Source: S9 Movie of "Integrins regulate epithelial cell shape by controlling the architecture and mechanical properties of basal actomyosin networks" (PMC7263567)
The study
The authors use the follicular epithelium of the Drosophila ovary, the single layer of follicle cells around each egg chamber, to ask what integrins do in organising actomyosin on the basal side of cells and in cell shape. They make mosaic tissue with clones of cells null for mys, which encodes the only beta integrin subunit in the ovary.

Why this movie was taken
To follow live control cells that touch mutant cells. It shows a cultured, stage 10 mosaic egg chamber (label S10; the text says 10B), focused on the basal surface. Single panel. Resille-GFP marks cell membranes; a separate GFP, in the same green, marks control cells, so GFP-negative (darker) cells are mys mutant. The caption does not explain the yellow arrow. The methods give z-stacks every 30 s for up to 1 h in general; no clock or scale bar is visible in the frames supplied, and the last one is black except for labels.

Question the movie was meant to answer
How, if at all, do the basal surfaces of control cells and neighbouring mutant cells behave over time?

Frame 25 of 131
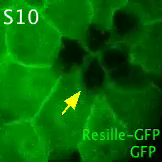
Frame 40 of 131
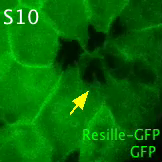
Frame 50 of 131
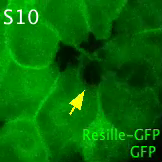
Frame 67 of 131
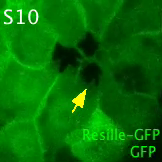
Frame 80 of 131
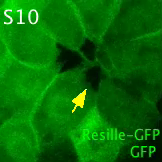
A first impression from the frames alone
One isolated mutant cell is covered without visible reopening, unlike the reversible clone cells. Seen: this cell's dark basal area is broad around frames 25-30, narrows to a slit along a control-cell border by about frames 49-53, and does not clearly reopen in the later sampled frames, where straight Resille-marked control contacts cross the region. The left, upper and arrow cells reopen repeatedly in the same period. Inference: cover may become stable once control cells meet from opposite sides beneath a mutant cell that is nearly surrounded by control neighbours. The mutant cell could also have lost its basal attachment or left the sheet. The notes stress reversibility and do not follow this exception to the end.

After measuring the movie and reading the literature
Control cells cover a small mutant cell
In one fly egg chamber, two of five integrin-lacking cells, one beside a mutant patch and one inside it, disappear from the basal view as normal neighbours occupy their place and do not reappear before the movie ends, so being isolated is not needed for lasting cover.

In this mosaic follicular epithelium, cells lacking the beta integrin appear as dark basal areas among green control cells. The first reader noticed one small dark area beside the main cluster that vanishes and does not return, and suggested that an isolated mutant cell is covered stably whereas clustered cells are covered reversibly.

The tests that would settle this, depth and a marker for the mutant cell, cannot be run on this single-plane movie, and the comparison that can be run goes against the suggestion. 

The disappearance itself is real. The dark area measures about 185-230 pixels in frames 1-10, shrinks to 139 at 18, recovers to 338 at 28, then falls from 148 at 44 to 10 at 50. None is detected from 51 to 130, and sampled minimum brightness stays at 58 or above from frame 54, against about 20 in open mutant cells. The same threshold does detect reopening of the upper and left cells.

The contrast with the clone fails. Of five mutant areas, two are lost without clear return, and one of those is the large right-hand cell of the cluster, 1039 pixels to none by frame 50, although it stays dim until about frame 75. The other three shrink with flicker, reach zero by threshold at 121-122 and partly return. The small cell is also doubtfully isolated, since a dark tongue runs towards the cluster in frames 11-22. In S3 and S6, two of two small mutant areas between control cells grow and stay open, though they were not verified as single cells. In S4 one clone-edge cell shrinks nearly to nothing.

Technical limits matter. Frame 24 is misregistered, and 48, 100 and 115 match other times better than their neighbours. The closure spans frame 48, local contrast falls slightly there, and much of the late loss in the other cells spans frame 100. That the mutant cell remains above the control cell is inference: the paper's side views show shrunken mutant cells in the layer and its supplement reports no apoptosis, but not for this cell.

The paper already shows the event: Figure 6F-F' is this movie at 0 and 40 minutes, with both cells dark and then covered, and its text reports control cells spreading over mutant ones. Active spreading and passive pulling were both left open. What remains is a small question, whether covering can become lasting for a given cell, resting on two cells in one movie.

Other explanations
(1) Plane choice, tilt or frame order makes the cover look abrupt or lasting: about 18%. For: odd frames 24, 48, 100, 115; contrast drop at 49-53; the bright-rimmed lower cell becomes a filled profile over about 41-49; a black edge enters at right near frames 97-100. Against: three neighbouring clone cells stay at 17-20 through the closure, and the loss lasts about 80 frames.
(2) Isolation or near-enclosure by control cells makes closure stable (the reader's reading): about 4%. For: timing in 1 cell. Against: 1 clone cell does the same; the S6 area goes 34 px (frame 1) to 241 (126) and the S3 area from 63 to mostly 280-475 after frame 60. Limits of that counter-test: only 2 areas, not verified as single cells, a different threshold, exact substage unknown; S6 also dips to 95 (96), and its tracker reads 0 at the final frame, which I did not view.
(3) Extrusion, internalisation or death: about 8%. For: early mys pre-follicle cells detach. Against: S1 Fig reports no apoptosis in stage 10 mys cells and Fig 6C-D shows shrunken mutant cells in the layer, but neither image is of this cell.

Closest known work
PMC7263567 (source; opened): nearest; the same covering in this very movie, and Fig 6F-F' shows the outcome for both cells. Left over: only the timing (one recovery, then no return for about 80 frames in 1 cell), which the passages read do not describe.
PMC6918751 (opened, passages): mys pre-follicle cells constrict basally, leave the basement membrane and are internalised, likened to extrusion in which neighbours spread to fill the gap; differs in stage (germarium) and lasting displacement.
PMC9752845 (opened, passages): Parvin/ILK follicle cells; no covering by neighbours in the passages read.
PMC5520696 (search abstract only): surplus polar cells enveloped by neighbours, basally last, before apoptotic extrusion.
PMC7810754 (search abstract only): basal lamellipodia seal apoptotic extrusion sites; different system.

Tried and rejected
Isolation as the cause: came out against (1 clone cell also covered; 0 of 2 small areas closed). Reopening between sampled frames: searched by threshold in every frame; none found. Repeated frames: none, but order anomalies found. Focus loss as sole cause of the closure: not favoured, not excluded. The S4 track fails after about frame 75: it reads 0 from 93 while a small dark spot is visible at 105-119, so S4 is no proof of permanence. My earlier wording that the whole clone becomes covered is narrowed: exposed area falls to 0 by threshold at 121-122 but partly returns.

